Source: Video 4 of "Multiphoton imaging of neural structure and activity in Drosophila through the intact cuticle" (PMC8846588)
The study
The authors develop 2-photon and 3-photon imaging of the adult fly brain without removing the head cuticle, and test it for structural and functional imaging.

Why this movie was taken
It is a motion test. A head-fixed adult male (mCD8-GFP driven by GMR15B07-GAL4), with head air sacs surgically moved out of the way, walks on an air-supported ball while ellipsoid body ring neurons are imaged by 3-photon excitation at 1320 nm. Upper left: membrane-targeted GFP (green; a structural label, not a calcium sensor); the arrow marks the cell body of the neuron of interest; scale bar 20 µm. Upper right: side camera view of the fly on the patterned ball, scale bar 2 mm, labelled as not synchronised with the imaging. Below: plots of movement distance (µm, blue) and the marked neuron's normalised intensity (green) for the whole recording; a red bar marks the current time. Imaging was at 6.5 frames per second for 150 s; the clock is in seconds. Whether the displayed images are motion-corrected is not stated.

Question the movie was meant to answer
How much do the imaged cell bodies move, and how much does their brightness vary, while the fly is on the ball?

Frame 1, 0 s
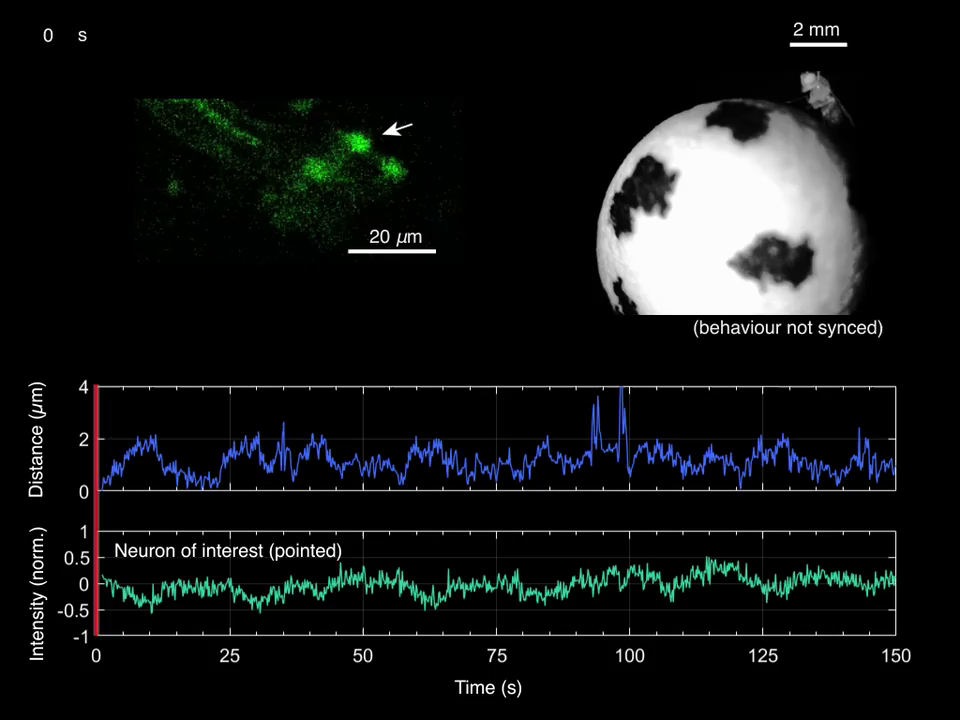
Ring neurons carry sensory and state-related signals into the fly's ellipsoid body, a central-complex neuropil used for heading and orientation. Their cell bodies sit in the outer rind of the brain and send neurites inward. Here three compact somata, each roughly 5-6 µm across and including the marked one, lie near fainter labelled structures that are probably neurites or neuropil. mCD8-GFP marks their membranes and does not report calcium, so a brightness change should not be read as firing.

Fixing the head does not fix the brain, which is soft, bathed in haemolymph and held by the neck connective, oesophagus and tracheae. In flies generally, leg effort, feeding movements, head muscle contractions and haemolymph pumping can all shift it. The experiment asks whether such forces carry a soma far enough to dim it or mimic activity.

At 0 s the marked soma is bright and its displacement is near zero, the apparent reference position. The fly is on the ball, but one unsynchronised image cannot show whether it is walking. The full traces, already drawn, show displacement mostly below about 2 µm, less than a soma's width, with brief larger excursions near 93-99 s. Brightness dips near 10, 30 and 63 s accompany broad displacement rises, probably because the soma partly leaves the focal volume.

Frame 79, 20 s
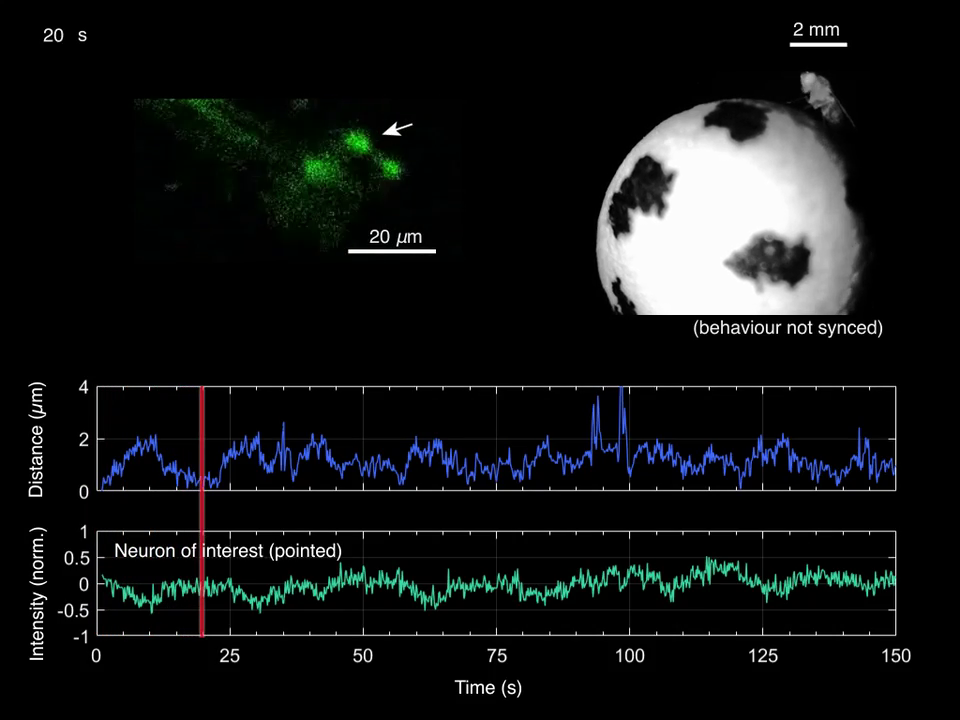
The brain drifts slowly out of its starting position and back. The marked soma's displacement climbs to about 2 µm by 8-11 s, then falls to around 0.5 µm or less by 20 s; the plotted curves run about 1 s behind the images. As it moves, the marked soma dims by roughly 40% and its outer neighbour by about half, while the third soma brightens by about 30% and a small isolated labelled profile appears by 4-5 s, persists to about 11 s, then fades. Bleaching or a general loss of signal would not do this. It fits tissue tilting or shifting in depth, carrying some membranes out of the focal volume and others in, which supports the earlier guess.

At 20 s the somata are bright again, but the neurite-like streak is less distinct than at the start, so the depth has probably not fully reset.

A swing lasting over ten seconds is far slower than strides. Slow changes in posture, muscle tone or haemolymph pressure are plausible, but untested here. The fly only rocks the ball by a few degrees, at most about 6 degrees near 3 s, with no net turn, giving no evidence of sustained walking, though this view is unsynchronised.

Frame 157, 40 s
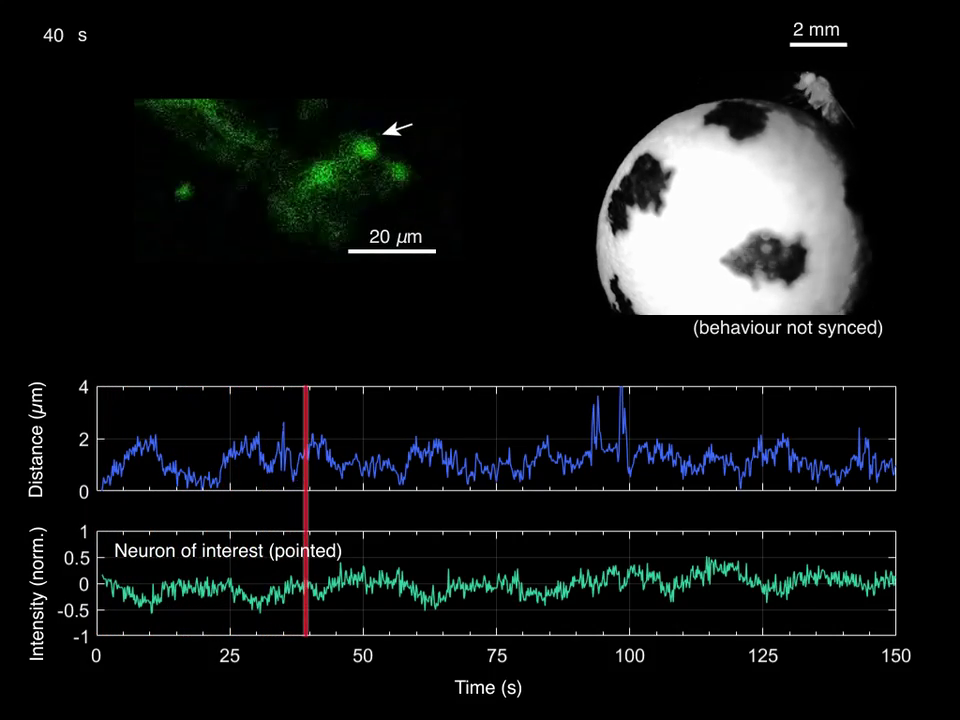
The brain repeats its slow excursion, and the soma cluster moves largely as one piece of tissue. The marked soma stays near its reference position until about 23 s, then reaches roughly 2 µm by 27-31 s as it and its outer neighbour dim while the third soma brightens. The small isolated profile reappears, as in the first swing. The same tissue planes therefore probably re-enter focus, suggesting elastic movement along a preferred path rather than a change in the cells.

An abrupt pull interrupts the return. Near 33 s the cluster jumps about 2.7 µm inward, toward the neurite-like streak and against the slow drift. The marked and outer somata dim by about a third and the third soma merges into a broad band of labelled membrane, so depth or tilt changed too. The somata regain their outlines in the next image, under a second later, and the cluster is back outward by about 35-36 s. A twitch of a head muscle or the gut could explain this, but no synchronised behaviour can test it.

At 40 s all three somata sit about 2 µm from their 20 s positions, so the displayed images retain motion. The marked soma is nonetheless fairly bright, so lateral distance alone does not set brightness; depth probably matters more. The ball has barely turned between samples.

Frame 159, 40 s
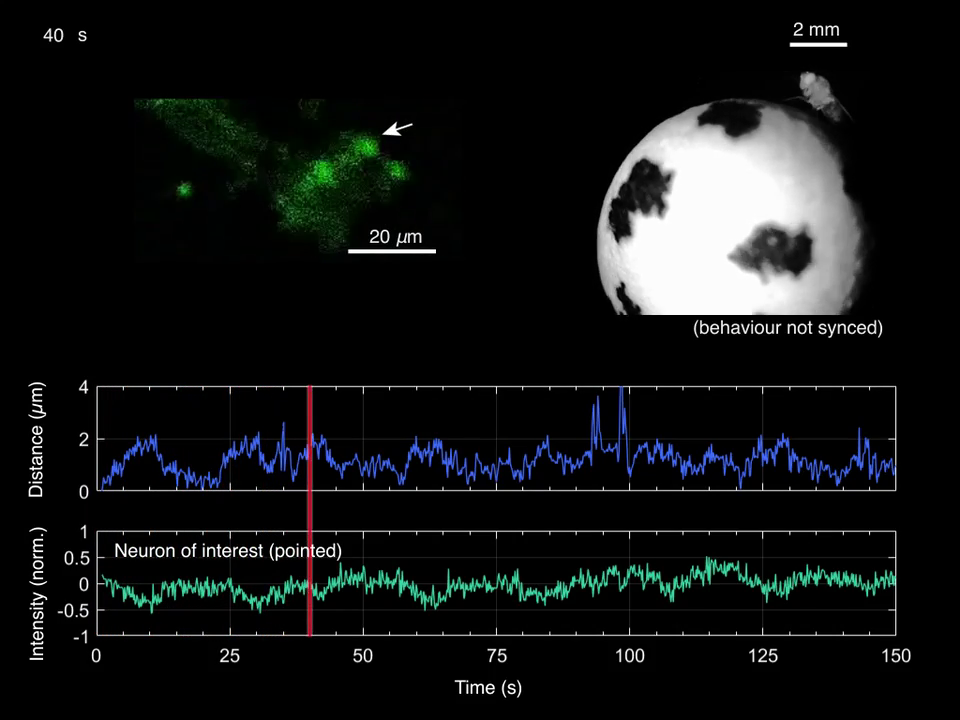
The brain is held near the outer end of a third excursion, and over this interval of roughly a second it barely moves. Displacement is close to 2 µm, yet all three somata keep nearly the same positions and spacing, with small brightness differences no larger than flicker. The isolated labelled profile is bright again, as in the two earlier swings, which supports the idea that the tissue returns along a similar path and brings the same membrane into focus. The marked soma stays visible, so its dimming is weaker than in those swings; the depth or tilt probably differs for a similar lateral shift.

The fly's body and legs change posture, and the ball turns about 6 degrees, roughly 0.5 mm at its surface. Most of this is a roll about the camera's line of sight that carries the surface under the feet from tail toward head, as a backward step or a braking push of the legs would. Because the views are unsynchronised, this cannot be matched to the steady soma position as evidence that stepping leaves the brain still.

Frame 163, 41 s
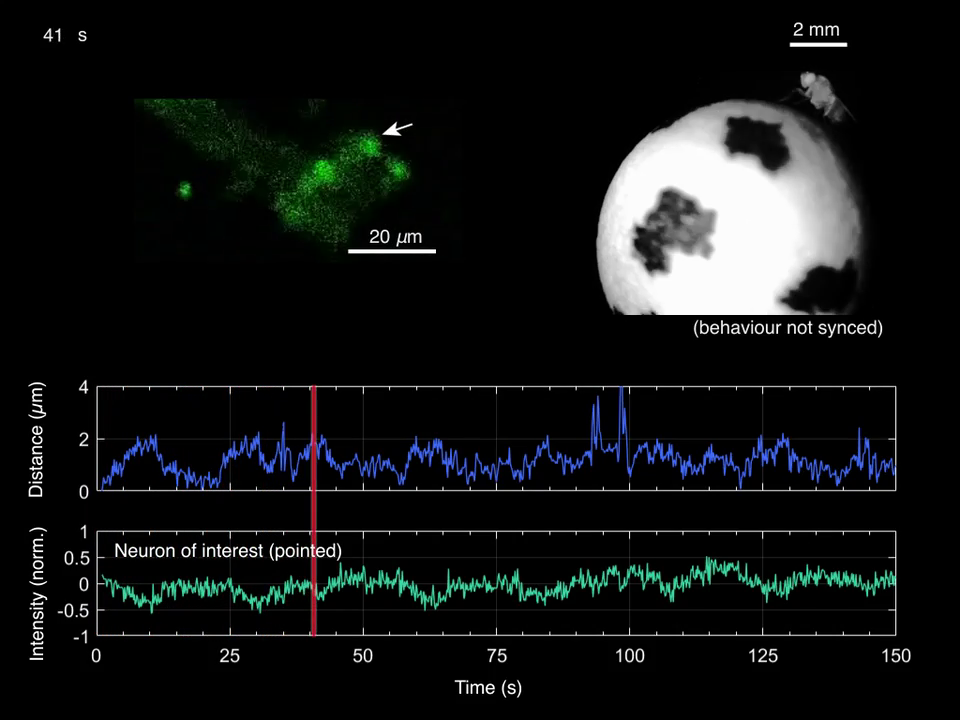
The fly makes its largest turn so far, while its ring-neuron somata shift by less than about 1 µm. The ball rotates about 27 degrees, roughly 2 mm at its surface, about an axis passing close to the fly's feet, so its camera-facing surface moves toward the tail. Forward walking would instead roll the ball about the camera's line of sight, and that component is under 1 degree, so this fits a turn in place, away from the camera. It falls between two successive images, so its speed cannot be resolved below about 0.8 s. It is the strongest evidence of leg-driven movement so far, but because the views are unsynchronised, it cannot show that the brain stayed this stable during the push.

The three somata keep their spacing and the isolated profile is at its brightest in this excursion, so the tissue is still near its displaced position. The marked soma remains about a quarter dimmer than at the start and looks less compact, with its trace dipping mildly around this time. A small depth shift is probably the cause, though photon noise could contribute.

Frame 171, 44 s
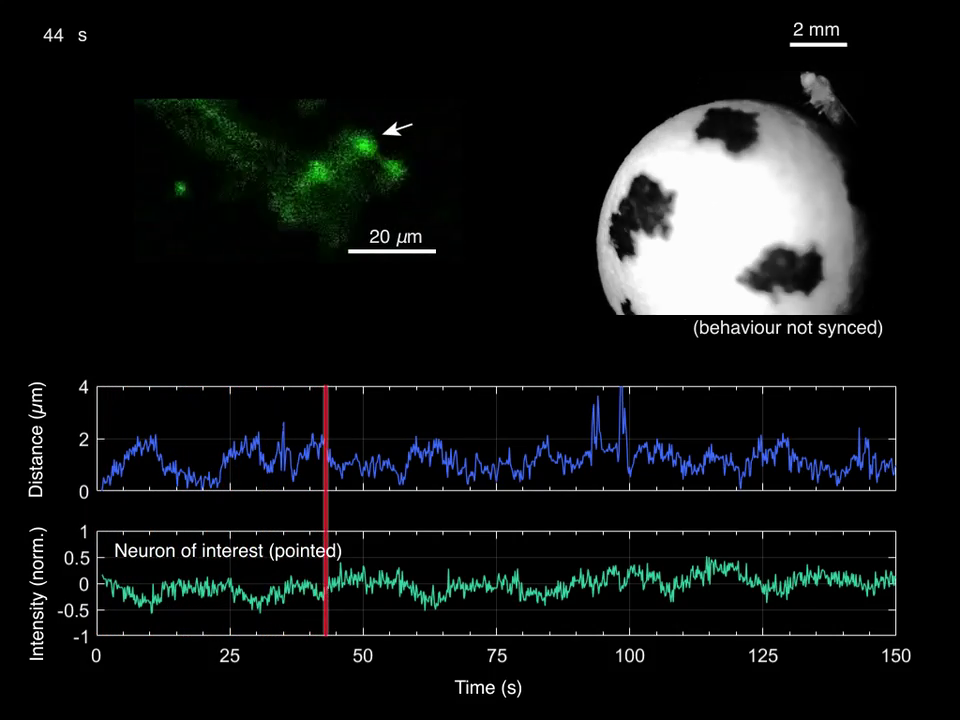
The brain begins to leave its third excursion, and tissue around the somata returns toward the starting focal plane. The somata and the isolated labelled profile shift together by about 1 µm, mostly partway through the interval, and the distance trace starts falling from about 2 µm. The marked soma becomes brighter and more compact, while the isolated profile and the diffuse labelled tissue beneath the somata fade. GFP changing in opposite directions in different structures again points to a change of depth or tilt, rather than altered expression or bleaching.

The fly stays nearly still at first, then the ball turns about 15-20 degrees, mostly at the end. This time the surface facing the camera moves toward the fly's head, about an axis passing close to its feet. That fits a turn toward the camera better than forward walking. The turn could accompany a posture change that relaxes the brain, but the views are unsynchronised, so this cannot be tested.

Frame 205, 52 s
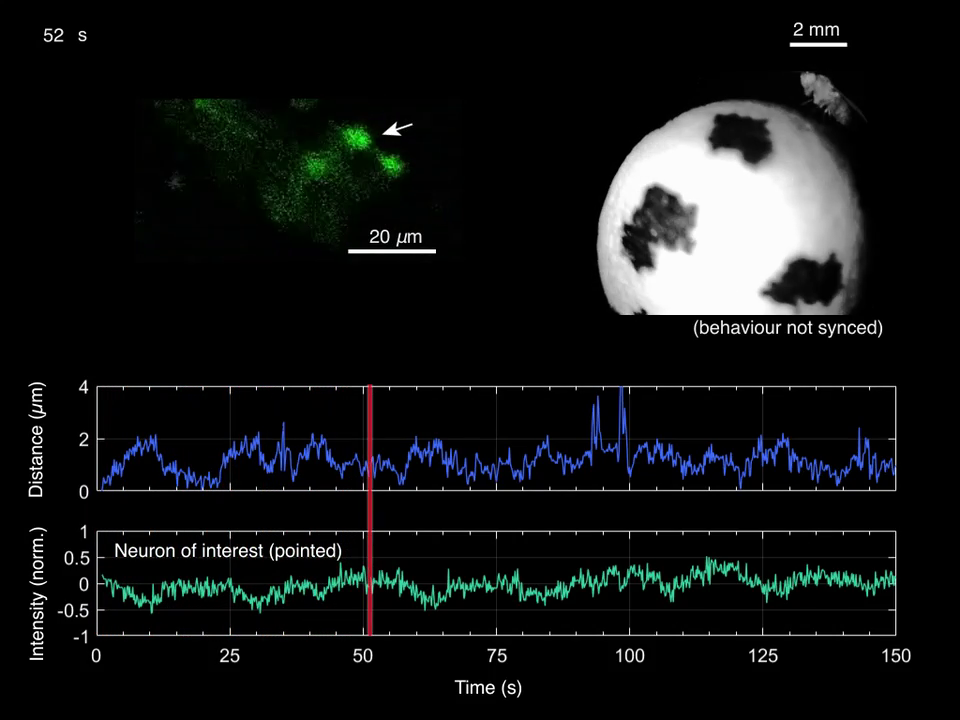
The brain completes most of its return from the third excursion in the first 3 s, then settles rather than resetting fully. The marked soma's displacement falls from about 2 µm and then hovers near 1 µm, while its mCD8-GFP signal rises to match or slightly exceed the starting level. The focal plane therefore probably cuts this soma at least as well here as at the reference position, so brightness does not simply track lateral distance.

The cell cluster again shows opposite changes. The marked and outer somata end brighter, the third soma is weaker by the end, and the isolated profile fades by about 47 s and stays faint. This reverses the pattern of the first two swings, as a shift in tilt or depth would, and argues against uniform bleaching.

The fly swings the ball back and forth in about eight turns of 5-14 degrees, nearly all about the axis through its feet, and ends about 12 degrees toward the tail side. Alternating turns toward and away from the camera fit this better than forward walking, but the unsynchronised view cannot link them to the brain's plateau.

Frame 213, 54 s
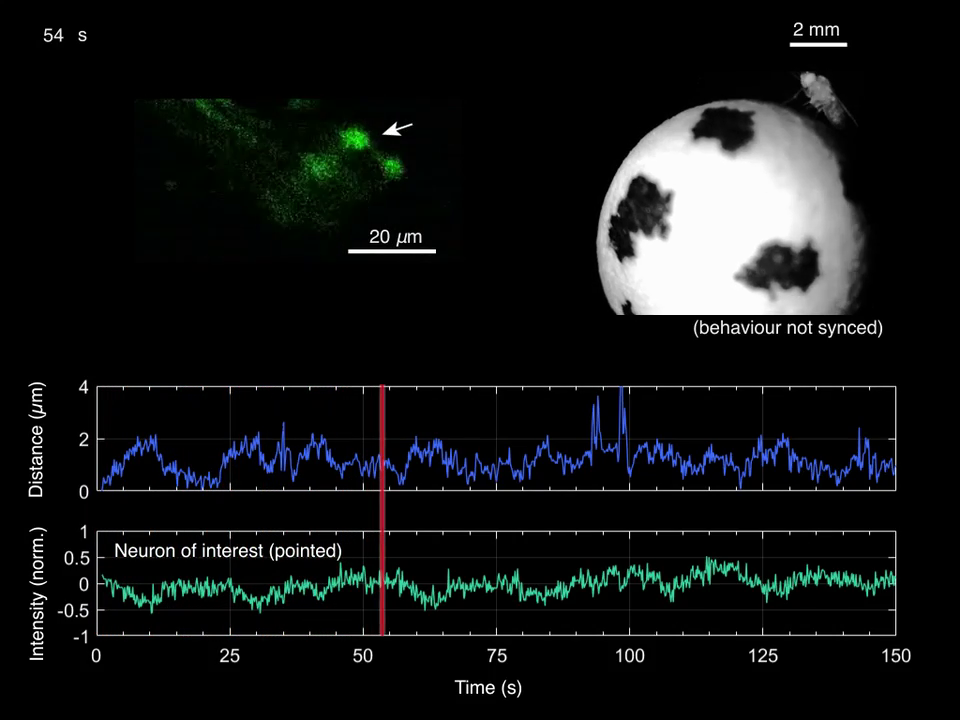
The brain rests on its intermediate plateau, near 1 µm from the reference position, while the fly makes a short turn on the ball. The three ring-neuron somata keep their spacing and move by no more than about 0.5-1 µm. The marked soma stays bright and compact, so it probably remains well centred in the focal volume. The diffuse labelled tissue beneath the somata looks weaker, and a neurite-like streak farther inward somewhat clearer. A slight depth change could do this, but photon noise leaves it uncertain.

The ball's camera-facing surface moves about 1 mm toward the fly's head, some 10-12 degrees, early in the interval, then stops. As before, this fits a turn toward the camera better than forward walking. Afterwards a thin appendage, probably a foreleg, reaches ahead of the head while the ball stays still, suggesting a posture adjustment or an unloaded leg. Because the views are unsynchronised, the steady somata cannot be credited to this particular turn.

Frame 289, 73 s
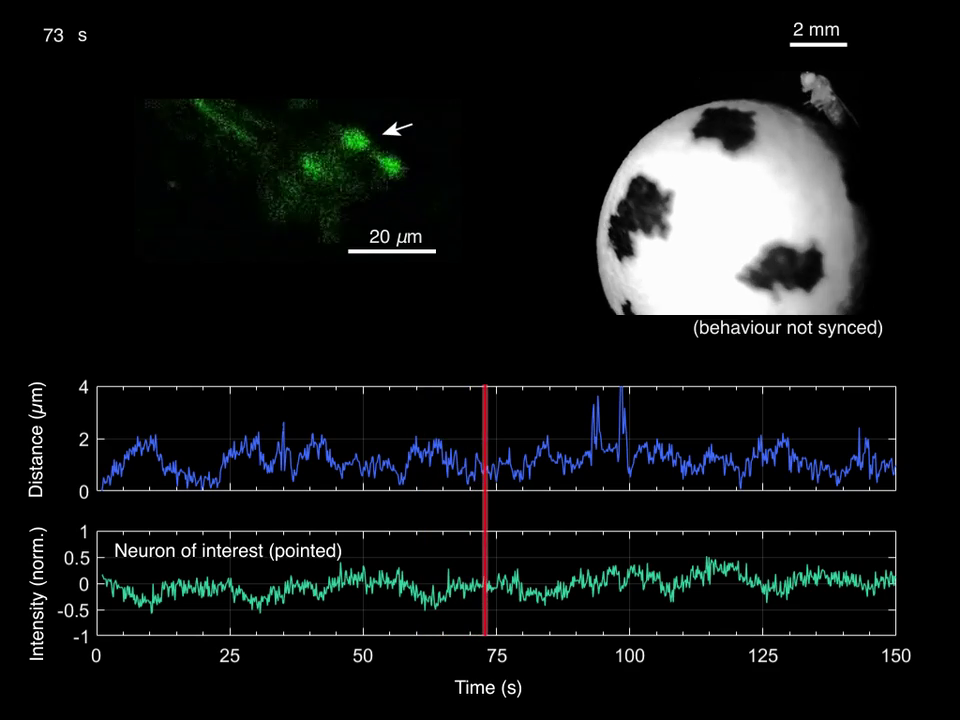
The brain makes a fourth slow excursion along what is probably the same path, leaving faster than it returns. The marked soma comes within about 0.5 µm of its reference position near 57 s, reaches nearly 2 µm by 60 s, stays out until about 65 s, then eases back to below about 1 µm by 73 s. At the outer end its mCD8-GFP signal falls by roughly 0.4-0.5 normalised units and its outer neighbour loses about half its signal, while the third soma and the isolated profile brighten. All of this has largely reversed by 67-73 s, strengthening the case for elastic tilt or depth movement. The return is not exact: the outer soma and inward streak are clearer at 73 s than at 54 s, and the third soma stays weaker than at the outer end.

The fly keeps making small turns, about 12 degrees away from the camera near 58 s and back within two seconds, then several of 4-9 degrees between 64 and 72 s, with almost no net turn. Being unsynchronised, they cannot be tied to the excursion. In a calcium recording, this dip lasting several seconds could be mistaken for reduced activity.

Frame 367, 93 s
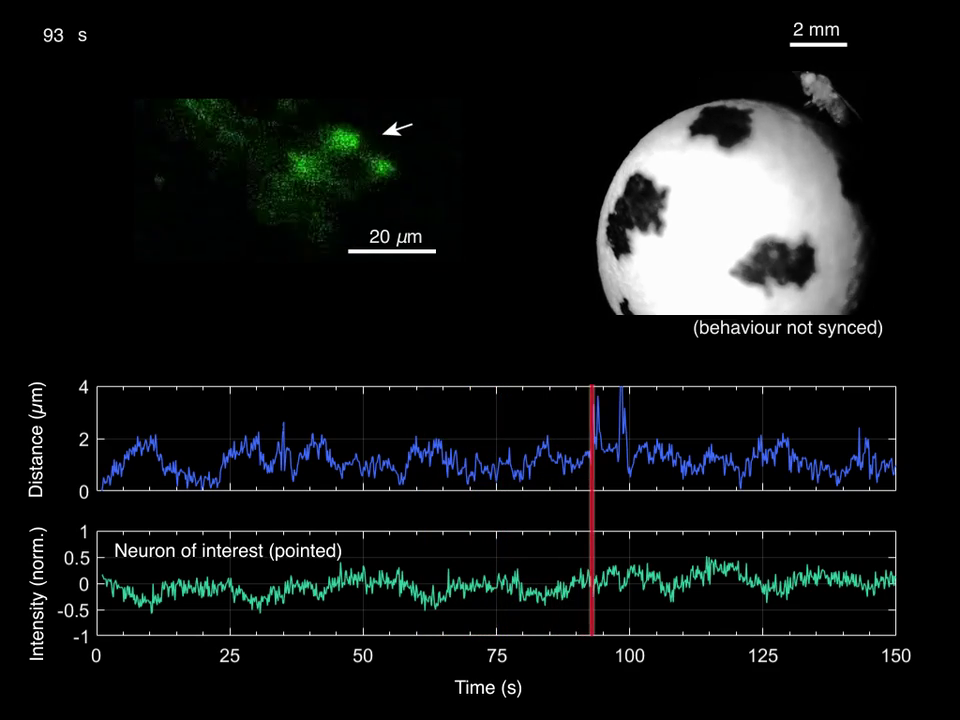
The brain makes a fifth slow excursion, then is suddenly pulled the other way. The marked soma stays within about 1 µm of reference until nearly 80 s, drifts to about 2 µm by 82-85 s, then eases back. Its mCD8-GFP dims as the outer soma fades and the third soma and isolated profile brighten. These signs of altered depth or tilt last until about 86 s, after the lateral drift has begun to reverse, and recover by about 89-90 s, so lateral shift runs slightly ahead of the change of plane.

At 92-93 s all three somata and the isolated profile jump about 3 µm toward the inward streak, opposite to the slow drift and in the direction of the pull near 33 s. The diffuse tissue and streak brighten as the jump begins and have faded, with the isolated profile, by 93 s, so depth or tilt changes too. The marked soma stays bright but looks broader, perhaps smeared by movement during the scan. The speed and direction suggest a different force, such as a head-muscle or gut contraction, but that is a guess.

The fly alternates turns of 4-14 degrees toward and away from the camera until about 85 s, then mostly rocks the ball by less than 5 degrees; the unsynchronised view cannot identify the cause of the pull.

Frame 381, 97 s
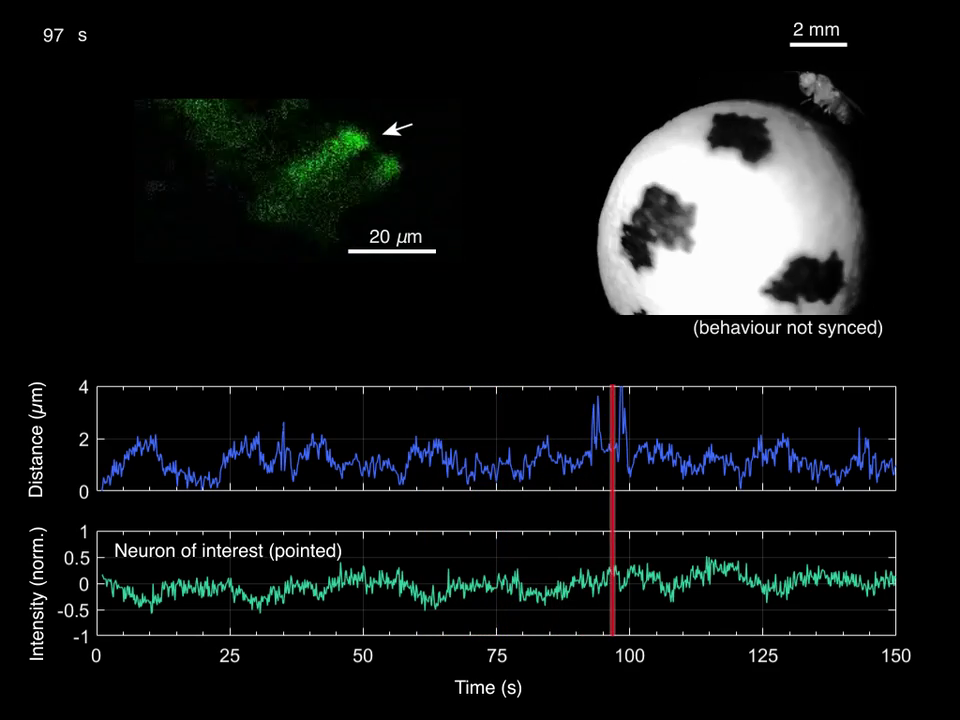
The brain rebounds quickly from the abrupt pull, then a different tissue plane enters the image. By about 94-95 s, the marked soma has moved back outward by roughly 2 µm, and its displacement falls from about 3 µm to a plateau near 1.7 µm. It stays bright and compact until 96 s, so the pull was brief and the tissue probably elastic. The isolated profile and diffuse tissue stay fainter than before the pull, so the tissue has probably not come back to quite the same plane.

At 97 s, the third soma loses its outline in a broad labelled band reaching to the marked soma, and the diffuse tissue roughly doubles in brightness. A similar band appeared during the pull near 33 s. Depth or tilt has probably changed, although smear during the scan could contribute. The marked soma's own GFP falls by about a tenth, as expected if the plane leaves its centre, and not from neural activity.

The ball is nearly still until the last second, then turns about 16 degrees, its camera-facing surface moving toward the fly's tail. This fits a turn away from the camera, but without synchrony it cannot be tied to the tissue change.

